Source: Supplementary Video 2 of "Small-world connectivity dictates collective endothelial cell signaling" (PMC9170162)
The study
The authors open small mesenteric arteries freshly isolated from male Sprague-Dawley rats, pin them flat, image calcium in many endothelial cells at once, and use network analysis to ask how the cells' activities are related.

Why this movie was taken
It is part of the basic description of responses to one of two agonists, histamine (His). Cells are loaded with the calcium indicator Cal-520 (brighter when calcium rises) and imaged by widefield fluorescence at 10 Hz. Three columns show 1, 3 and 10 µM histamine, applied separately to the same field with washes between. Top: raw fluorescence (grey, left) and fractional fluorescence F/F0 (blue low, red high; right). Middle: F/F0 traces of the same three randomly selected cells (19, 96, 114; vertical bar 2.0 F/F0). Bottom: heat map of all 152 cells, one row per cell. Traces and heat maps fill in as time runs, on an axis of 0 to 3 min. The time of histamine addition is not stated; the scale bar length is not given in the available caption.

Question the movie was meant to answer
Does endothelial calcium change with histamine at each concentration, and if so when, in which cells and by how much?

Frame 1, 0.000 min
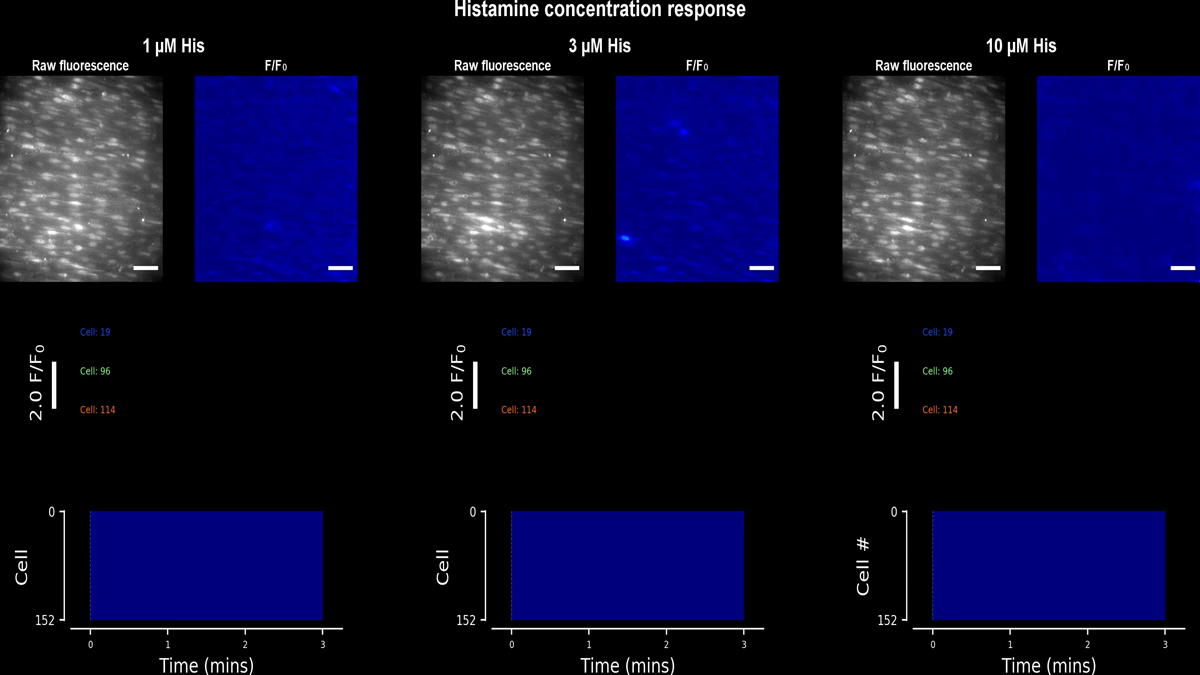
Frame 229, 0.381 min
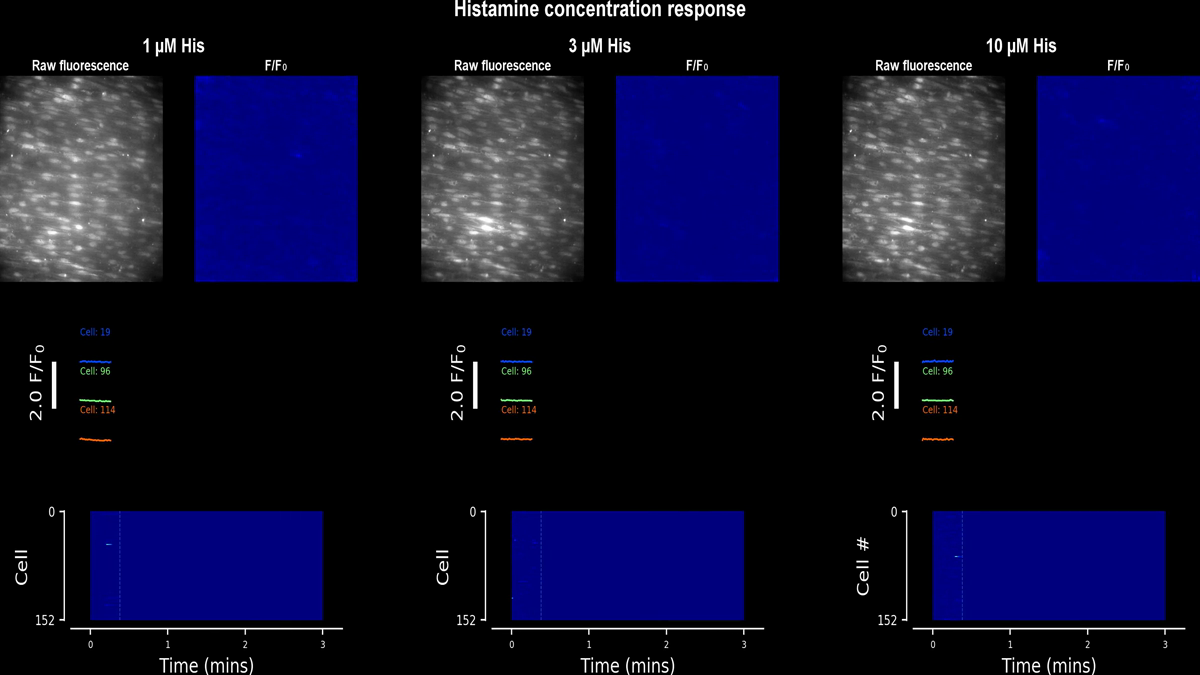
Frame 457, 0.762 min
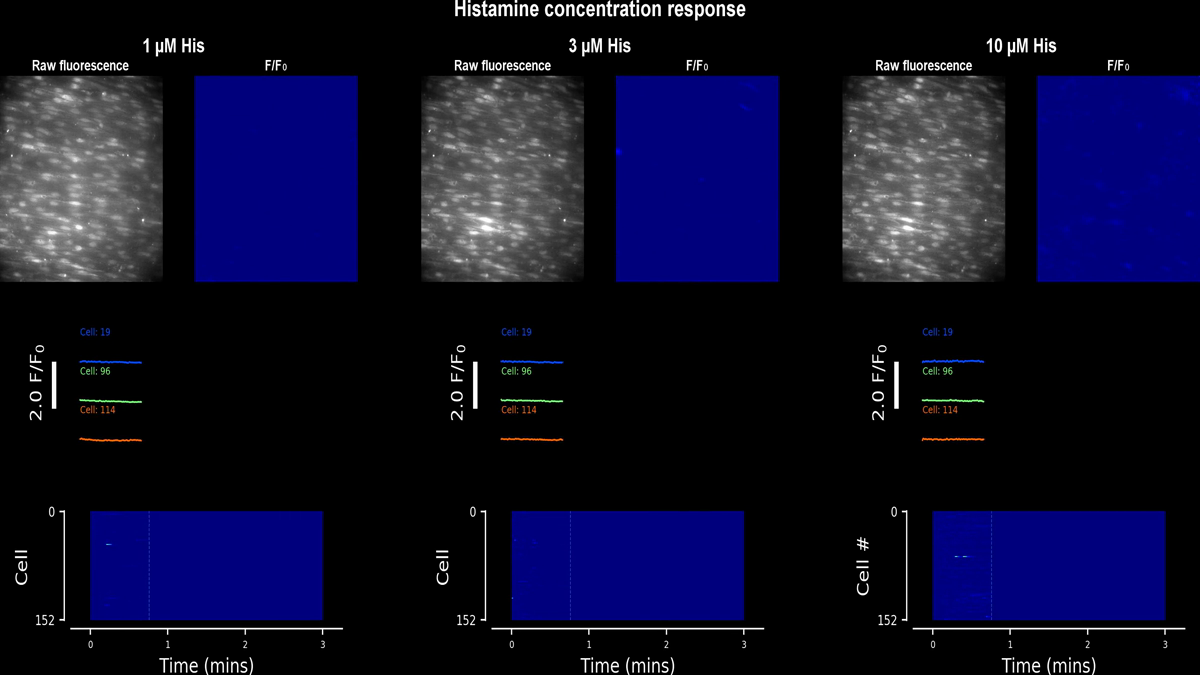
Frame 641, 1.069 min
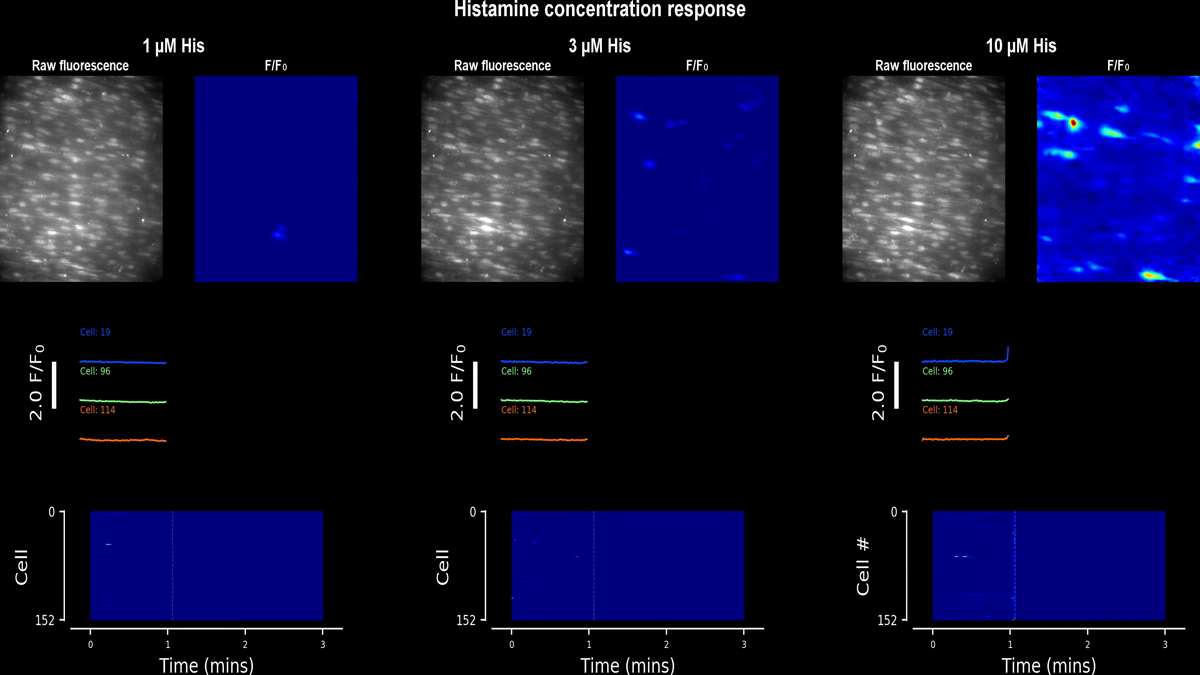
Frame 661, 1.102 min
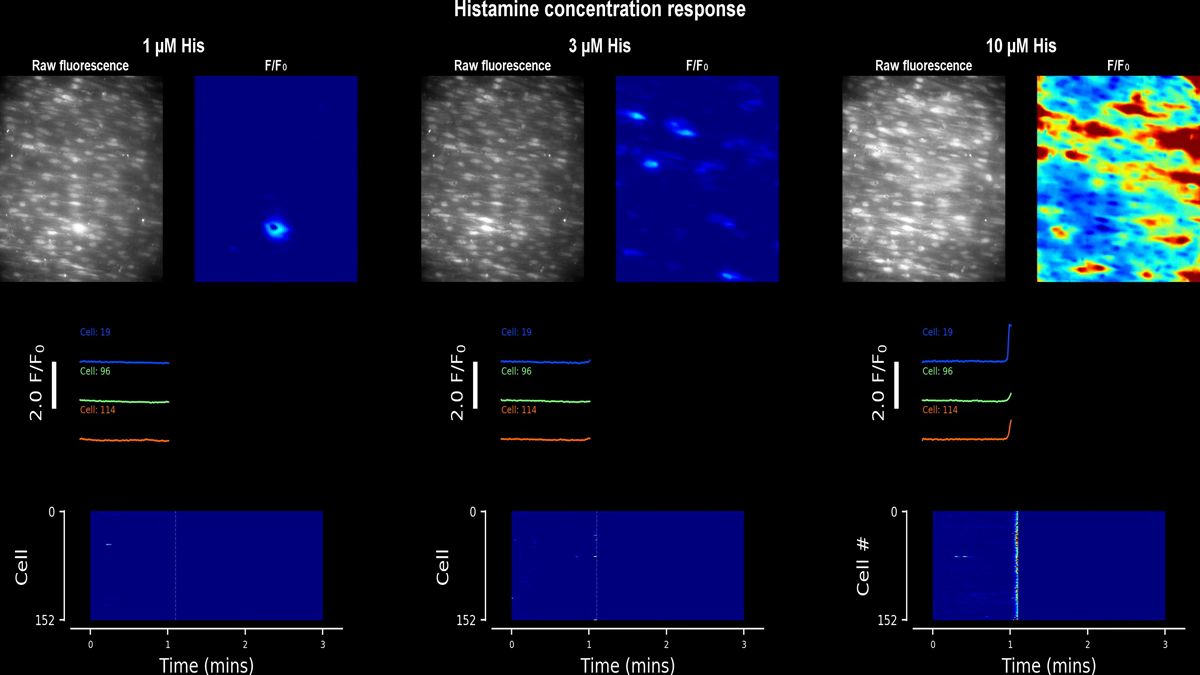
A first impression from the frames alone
A spontaneously active site recurs across runs and is among the first to respond to 10 µM histamine. Seen: in the 10 µM run a small site at the same place is raised near 0.43, 0.69 and 1.03 min, and is among the raised sites at 1.069 min. A spot at closely matching relative position is already raised in the first frame of the 3 µM run. A second 10 µM spontaneous site, at the far edge near 0.17 min, also lies close to one of the first strong responders at 1.069 min. Inference: resting excitability and histamine sensitivity may be one stable property, for example more IP3 receptors or higher resting IP3, making such cells initiators. The 1 µM ring cell is a counterexample because it stays quiet early at 3 µM. The 1.03 min event may itself be the histamine onset. I matched sites by eye, not by cell mask.

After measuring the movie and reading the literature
Same artery cells flicker repeatedly before histamine
In one artery two cell-sized sites, plus one thin streak, flashed with calcium before two successive histamine doses, but flashing beforehand did not reliably mark the cells that answer histamine first.

Before histamine arrives most of this endothelium is silent, but a handful of sites flash. The first reader saw one at the left edge flash in two recordings and rise among the first with 10 µM histamine. That is correct. The fields overlay to under a pixel. Site A fires at 0.01, 0.12 and 0.89 min before 3 µM and at 0.43 and 0.68 min before 10 µM, in raw fluorescence too. In the 10 µM run it rises again at about 1.02 min, ahead of nearly everything else. The bottom-edge site flashed once, at 0.19 min, and responded early.

The proposed meaning, that resting excitability and histamine sensitivity are one property and such cells are initiators, is not supported. The decisive test needs the authors' cell masks, which are not available; my substitute uses response centres. Of five sites active before 10 µM, two are among the very first responders and two are average or late. Site A is average or late at 3 µM. Sites active before 3 µM respond early to 10 µM under a whole-field test (p=0.006), but the field has fast and slow regions: against neighbouring centres p is 0.11-0.21, and 0.27-0.43 without A. Pooling 13 sites gives percentiles near 0.5; a variant gives p 0.02-0.07 at the lowest thresholds only. The measure is not blind: latencies at 3 and 10 µM correlate at 0.56. A small effect cannot be ruled out. Site A also fires often enough to land in the onset window by chance 14-19% of the time, although its onset event is larger than its two earlier ones in that run.

What survives is recurrence, narrowly. Without border spots and a thin streak, two of three sites active before 10 µM had fired before 3 µM, against 0.05 expected (p=0.0004-0.0007). Against a general trait, the 1 µM run shares no such cell-like site with either later run. In the acetylcholine movie one of three run pairs recurs (two of seven sites, p 0.0008-0.009); overall it is two of six pairs. Persistence of a cell's state over one wash, or after-effects of the previous dose, would both fit. No cause was tested.

The source paper shows reproducible evoked responses and plots this experiment without analysing resting events in anything I read or opened. The nearest earlier work reports sparse spontaneous transients and fixed per-cell acetylcholine sensitivity (PMC4836367). New here is only that a few sites fire at rest twice, without demonstrated predictive value.

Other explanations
(1) Stable per-cell excitability sets both resting firing and histamine latency (about 15%). For: A and B at 10 µM; B, C and E (68,56) early at 3 µM. Against: A late at 3 µM; (90,190) late at both doses; ring cell and neighbour (62,148) among the last at 3 µM; pooled tests null or fragile.
(2) A's 1.03 min event is wholly spontaneous (about 30%, compatible with the main reading). For: firing rate. Against: larger than A's two earlier events in that run (about 0.35-0.4 vs 0.15-0.21 dF/F) and coincident with other first responders.
(3) Regional confound: one region responds sooner and holds more active sites. Supported for the latency link, since p values shrink with local nulls. Not sufficient for recurrence within 5 px.
(4) Artefact (debris, drift, display scaling). Rejected for A, B, C: transients lasting seconds in raw fluorescence, sub-pixel registration. Not rejected for border spots; the streak may be a projection or another cell type.
(5) Residual agonist, or recovery after the previous dose, making the same cells fire. Not excluded. The paper washed 5 min to a stable baseline, but the absence of cell-like shared sites with the 1 µM run is also what this would predict.

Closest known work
NEAREST, opened (passages): PMC4836367, same group, pressurised artery. Spontaneous whole-cell transients in 0.97% of cells, not propagating; fixed per-cell ACh sensitivity; repeatable evoked wave patterns. Same: sparse spontaneous single-cell events, stable evoked behaviour. Left as new: that 2 cell-like sites fire at rest in two successive recordings of one field; no link to first response.
PMC6891240 (opened, passages): spontaneous local signals in about 200 mesenteric endothelial cells, attributed to IP3 receptors; no recurrence or latency link in the passages read.
PMC7538703 (opened, passages): unstimulated events start near myoendothelial projections; no latency.
PMC12243451 (opened, passages): IP3-driven propagation; nothing on resting firing predicting response found.
PMC3651233 (opened, passages): lung microvessel oscillations; nothing on pacemaker cells returned.
PMC9506623 (abstract only): islet 'first responder' beta cells with high excitability; same idea, other tissue.

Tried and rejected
Cell marking by raw brightness with raw event counts: bleaching and drift create false events and key sites are missed; kept only for the latency correlation. Its own spontaneous-to-latency tests were mixed (p 0.004-0.70). Whole-field shift nulls for latency: biased by the regional gradient, replaced by neighbouring centres. Pooled ACh p=0.0017 at one relative threshold weakened to 0.009-0.10 at others; not claimed. 10 nM ACh latency (p 0.007-0.014 for two sources, 0.77 for the third): not used, since the response is slow and continuing spontaneous firing would itself cross threshold. Heat map rows not matched to sites (under 1 px per cell). Very small p at the strictest threshold in a check ignored, because no response centre lay close enough to the site for the null to count it.

